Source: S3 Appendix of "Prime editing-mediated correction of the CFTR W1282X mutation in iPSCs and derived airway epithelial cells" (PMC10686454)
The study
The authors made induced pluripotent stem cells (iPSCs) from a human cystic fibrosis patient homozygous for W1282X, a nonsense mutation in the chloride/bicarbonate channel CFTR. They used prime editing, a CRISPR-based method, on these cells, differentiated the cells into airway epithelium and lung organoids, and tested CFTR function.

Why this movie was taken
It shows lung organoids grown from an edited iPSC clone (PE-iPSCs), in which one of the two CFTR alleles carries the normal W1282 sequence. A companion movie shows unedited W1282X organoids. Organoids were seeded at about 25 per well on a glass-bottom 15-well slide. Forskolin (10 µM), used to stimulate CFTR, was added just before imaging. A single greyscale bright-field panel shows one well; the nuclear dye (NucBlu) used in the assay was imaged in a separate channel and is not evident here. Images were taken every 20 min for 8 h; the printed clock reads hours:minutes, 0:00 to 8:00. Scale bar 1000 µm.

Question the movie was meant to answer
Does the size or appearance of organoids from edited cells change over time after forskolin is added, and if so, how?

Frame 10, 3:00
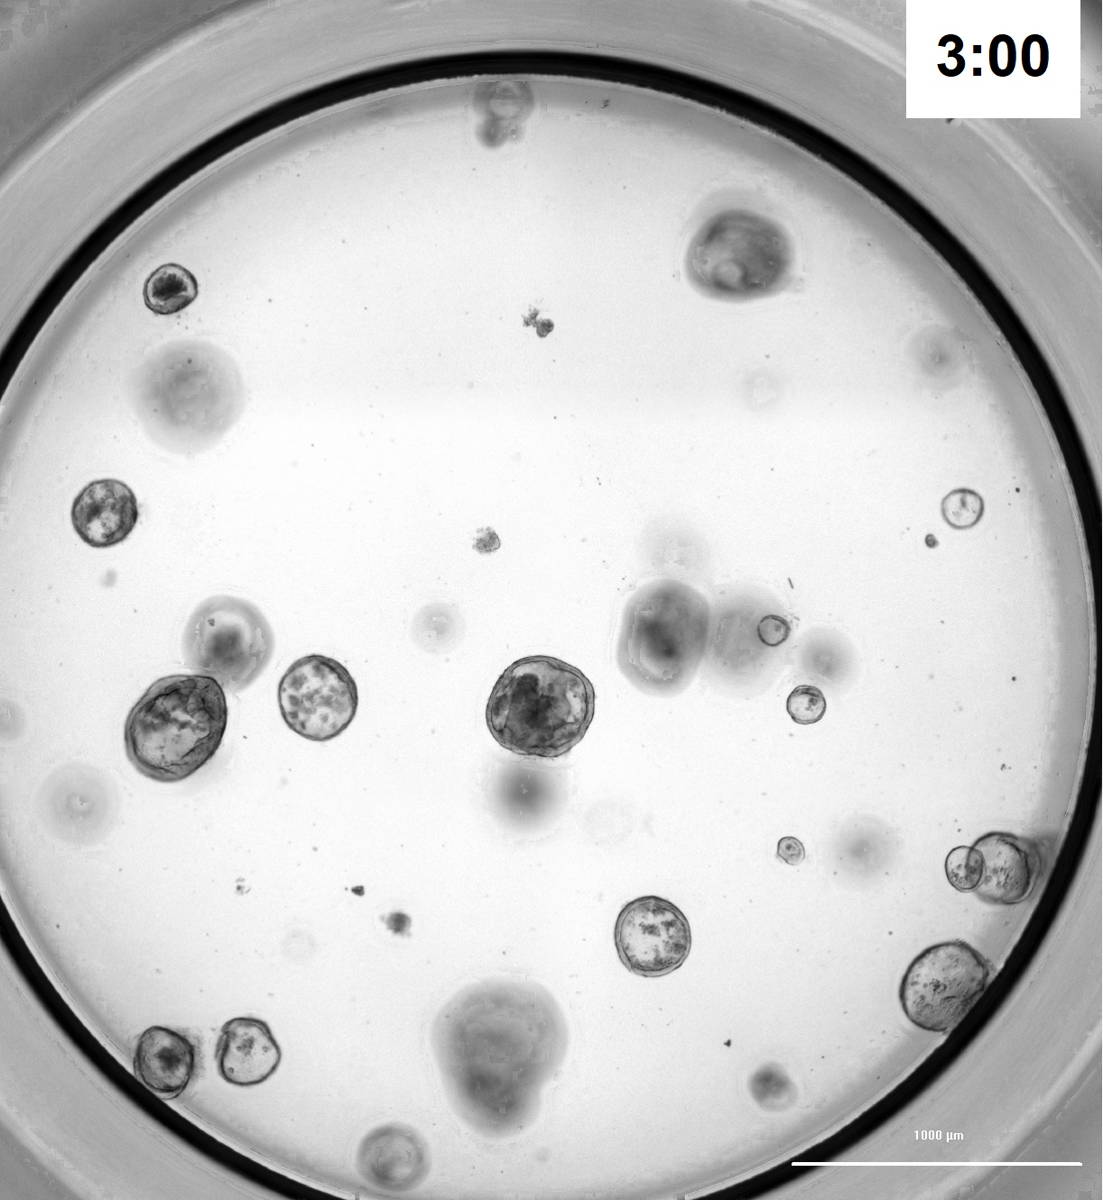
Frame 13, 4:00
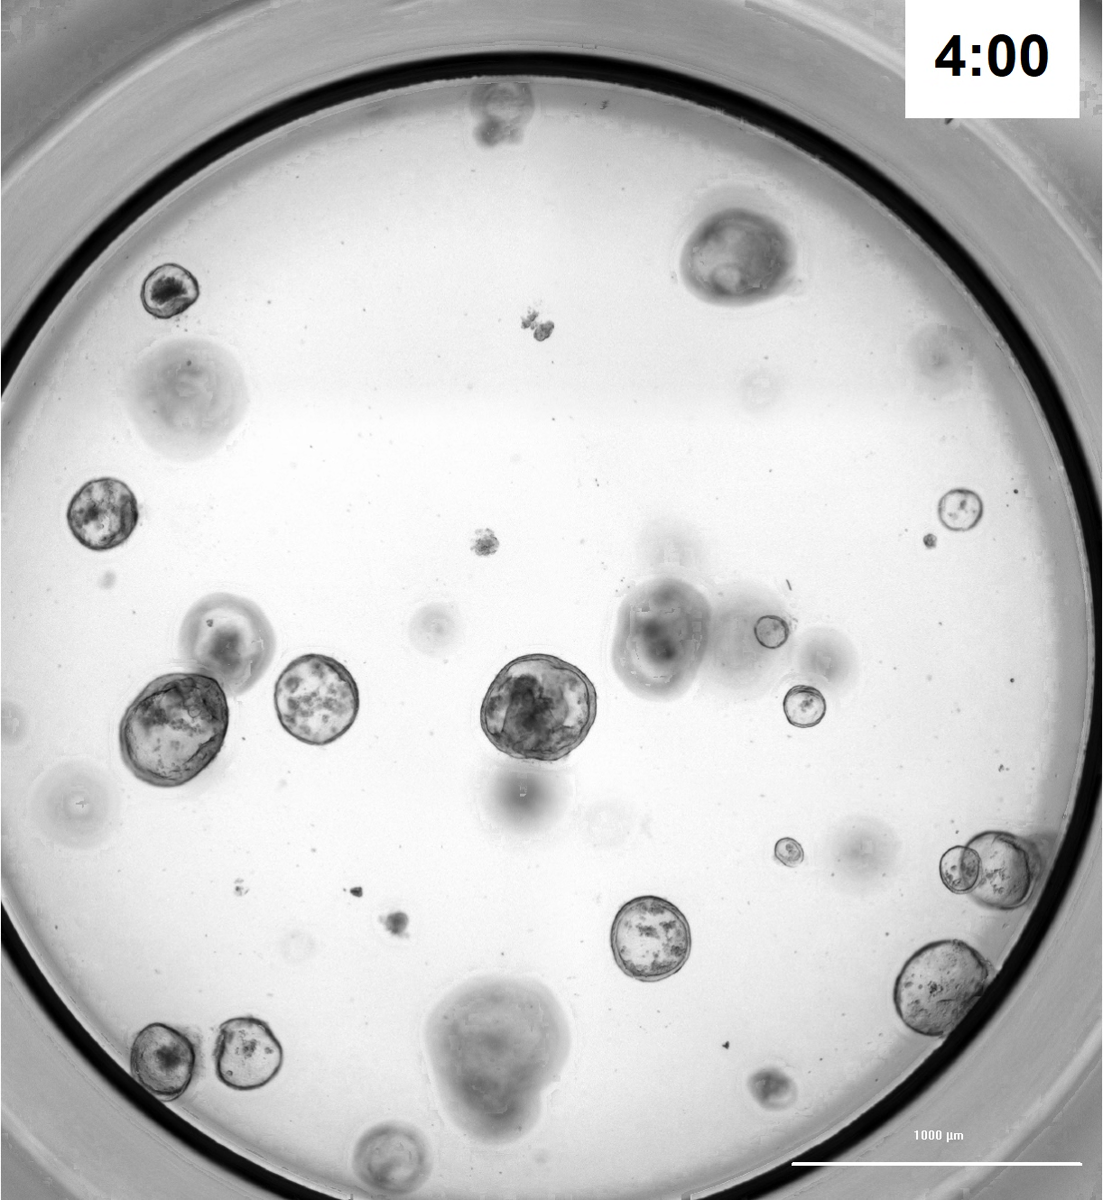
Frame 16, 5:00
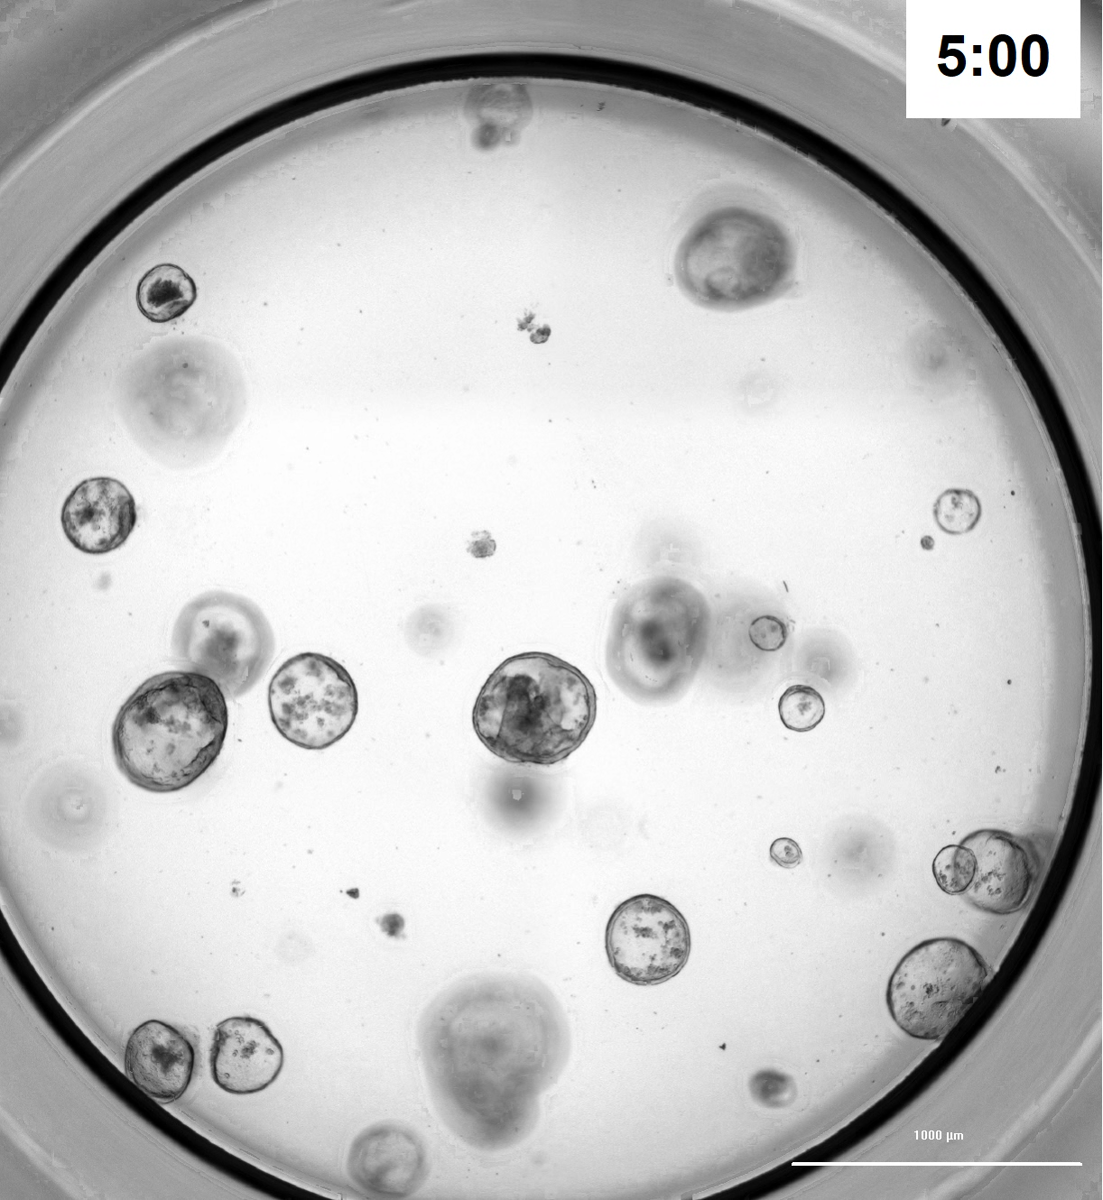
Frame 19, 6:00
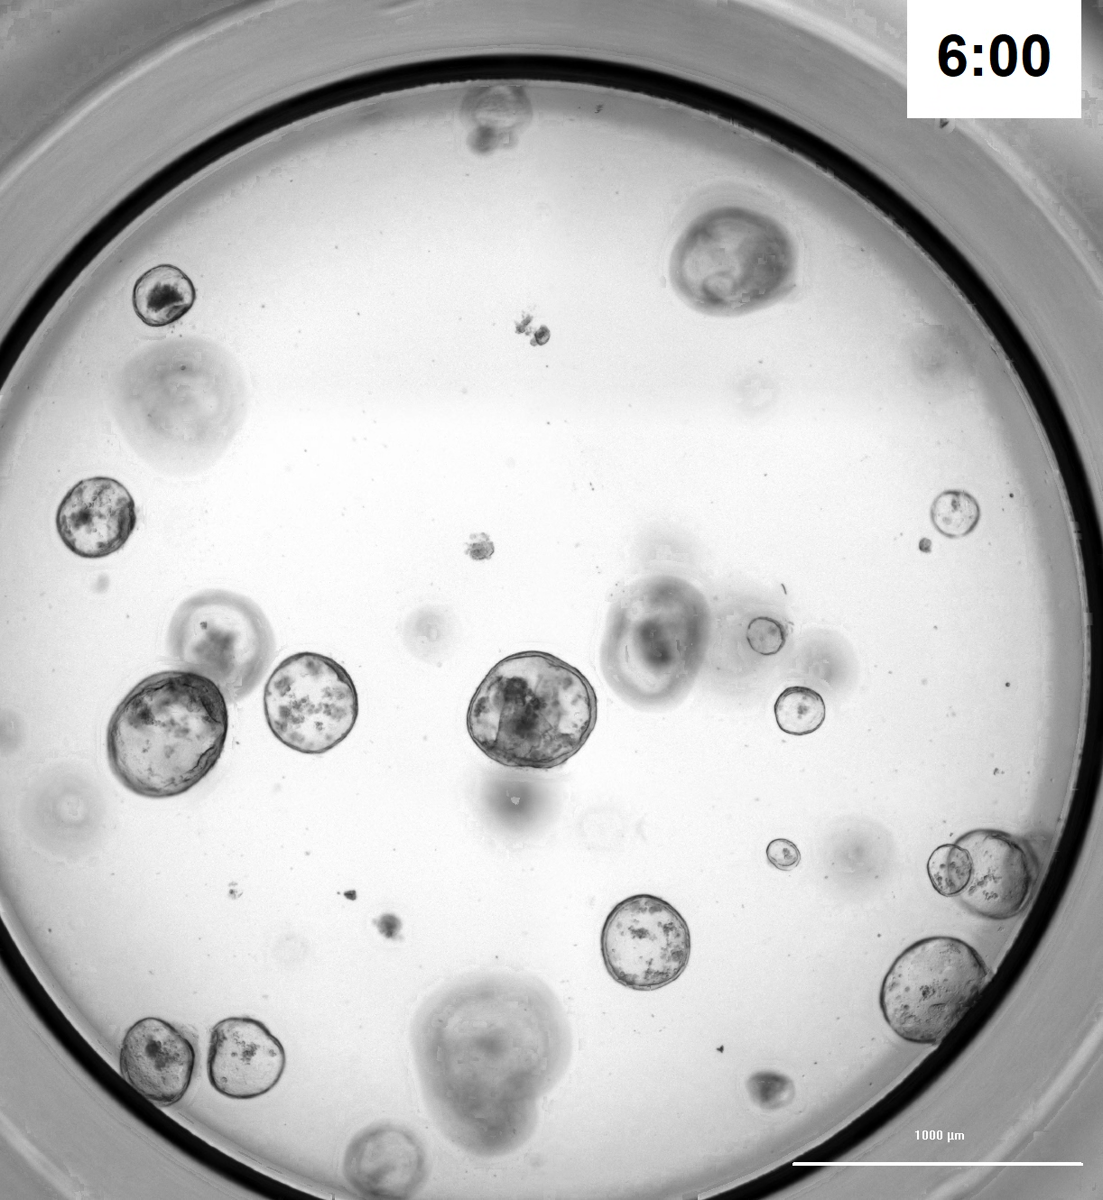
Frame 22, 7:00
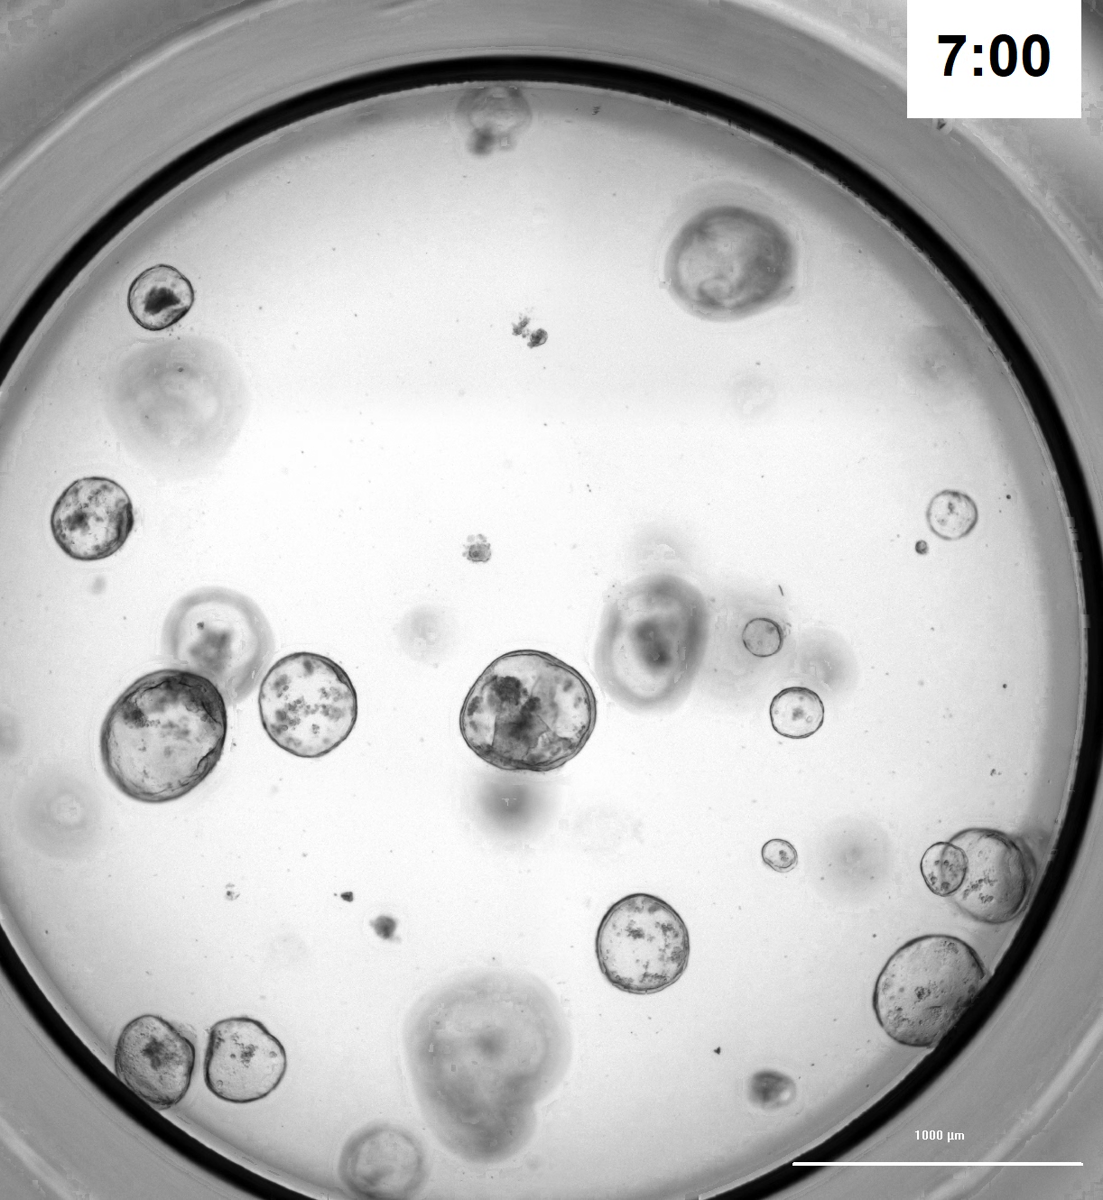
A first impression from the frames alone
An internal sheet may act as a tether that makes the central organoid swell anisotropically. Seen: from about 3:00 a straight edge crosses the lumen, nearly at right angles to the axis of greatest widening. It stays straight as the lumen grows, and a paler angular sheet appears beside it later. My notes record less expansion in height than in width. Inference: a sheet under tension, such as an epithelial septum left from fused cysts, an infolded wall or a mucus strand, could restrain the wall along its own axis. The notes treat the sheet and the unequal expansion as unrelated. If linked, lumen architecture as well as CFTR output would affect outline-based swelling readouts.

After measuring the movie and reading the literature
Internal straight edge does not visibly restrain swelling
In one of ten tracked swelling lung organoids a straight internal edge is real, but it reaches the wall visibly at only one end and the organoid grows almost as much along it as across it, so the movie gives no sign that it acts as a tether; a direct test needs 3D imaging or cutting.

The decisive tests, a 3D stack and cutting the sheet, cannot be run here. What follows tests only whether the outline behaves as a tether predicts, in one organoid of ten tracked.

When forskolin opens CFTR, edited lung organoids fill with fluid and their dark interiors clear. The central organoid roughly doubles its outline area (x2.15-2.19). As it clears, a straight edge appears on the left of its inner mass, and later an angular pale sheet at lower right. The edge is genuine: it moves with the organoid and stays within about half a pixel rms of a line.

A tether needs two anchors. Only one wall end is visible. The edge spans 0.28-0.45 of the wall-to-wall distance; its upper end fades at a dark clump, and fluid opens between that clump and the top wall. An anchor out of plane is possible.

A tether should also restrain growth along itself. Along-to-across growth is 0.969 from 3:00 to 8:00, a small bias in the predicted direction and larger than repeat scatter. But it is 0.963 over the shorter period before 3:00 and 1.004 in the last hour. Timing is only suggestive, since the sheet may have been hidden earlier. More directly, the chord carrying the edge stretches x1.312 and its mirror chord x1.292: the edge side is not held back. Imposed restraint in a synthetic sequence from this organoid was recovered, so a strong tether should have shown.

Two results lean the other way. The organoid ranks third of ten for unequal growth and has the lowest area gain of the ten. Both could mean mild restraint; both also fit a large organoid packed with inner material. Two organoids were more unequal, one visibly a folded organoid opening out.

The best account, inferred, is a residual fold, partition or luminal mass uncovered during swelling, plus unfolding of an irregular organoid. Rounding is incomplete as an explanation, since the axis ratio is 1.11 at both ends with a turned axis; tilt or crowding may contribute. Blocky patches in blurred neighbours warn that planes may be merged or compressed.

The unedited movie barely swells and cannot test the idea. The paper's passages and Fig 3 report overall size only. Internal structures that truly force anisotropic lumens are known in hepatocytes (PMC8329733). What is left here is one described edge, without demonstrated restraint.

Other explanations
1. Load-bearing tether between two wall points (about 8%). For: straightness; 2-3% bias in the predicted direction; lowest area gain of 10. Against: 1 of 2 wall ends visible; the gap above the clump opens; the edge chord is not restrained relative to its mirror; no bias in the last hour. Untested: out-of-plane anchor.
2. Compliant septum or tented fold under tension, too soft to shape the outline measurably (about 17%). For: straight edges and a pale angular sheet converging on a dark knot. Against: nothing direct; needs 3D.
3. Tilt, rotation or crowding by neighbours (possible contributor, not separable). For: major axis turns from 144° to 172°; a defocused organoid lies just below and radial stretch is least at the bottom, about 85°. Against: that neighbour is in another focal plane and contact is not shown.
4. Image artefact (under 5% for the edge itself). Sharp blocky patches sit in blurred neighbours, frames 10-25, suggestive of focus merging or compression (inferred), so apparent contact with the wall may join different heights. Against: the edge is oblique, persistent and moves with the organoid.

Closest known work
Nearest opened: PMC8329733 (passages): apical bulkheads traverse hepatocyte lumina and enforce anisotropic expansion; Rab35 silencing removes bulkheads and anisotropy. Same: internal transverse structure limiting lumen shape. Differs: subcellular actin/tight-junction structures with perturbation; here one unstained edge about 150 µm long and no demonstrated restraint. Left as new: only the description of one straight edge in one iPSC lung organoid during forskolin swelling.
PMC12238380 (passages): several lumens form and fuse to one, pressure-driven in MDCK and pancreatic spheres. Same: partitions may be leftovers between lumens (inference). Differs: other tissues, days, 3D markers.
PMC10094586 (passages): iPSC lung and airway organoids swell in forskolin; area readout; cell debris in lumens; no septum or directional analysis in passages read.
PMC12807866, PMC12558486, PMC9351388, PMC7349680: abstract openings only, not opened.

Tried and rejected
Threshold segmentation leaked into the blurred organoid below; its x1.50 by x1.10 was discarded and polar edge tracking used (overlays checked). First synthetic control had a start-up bias of about 3%; fixed by padding the first frame. Parallel chords at fixed pixel offsets (x1.29 on edge, x1.23-1.28 elsewhere) are not a fair test because off-centre chords of a growing disc stretch more; replaced by mirror and fractional chords. Claim that inequality totals more before than after frame 10 was softened: totals are similar in a check and only the rate differs. Automatic edge length drops between frames 15 and 16 as the upper part loses contrast, so edge stretching cannot be settled; hand-read ends give about 37 and 45 px at frames 10 and 25. No pinch at the edge foot: the radial minimum is at about 85°, foot at 147-136°. Three W1282X organoids tracked: areas x1.01-1.21, directional ratios 1.10-1.34, with irregular outlines and break-up; not a fair null.

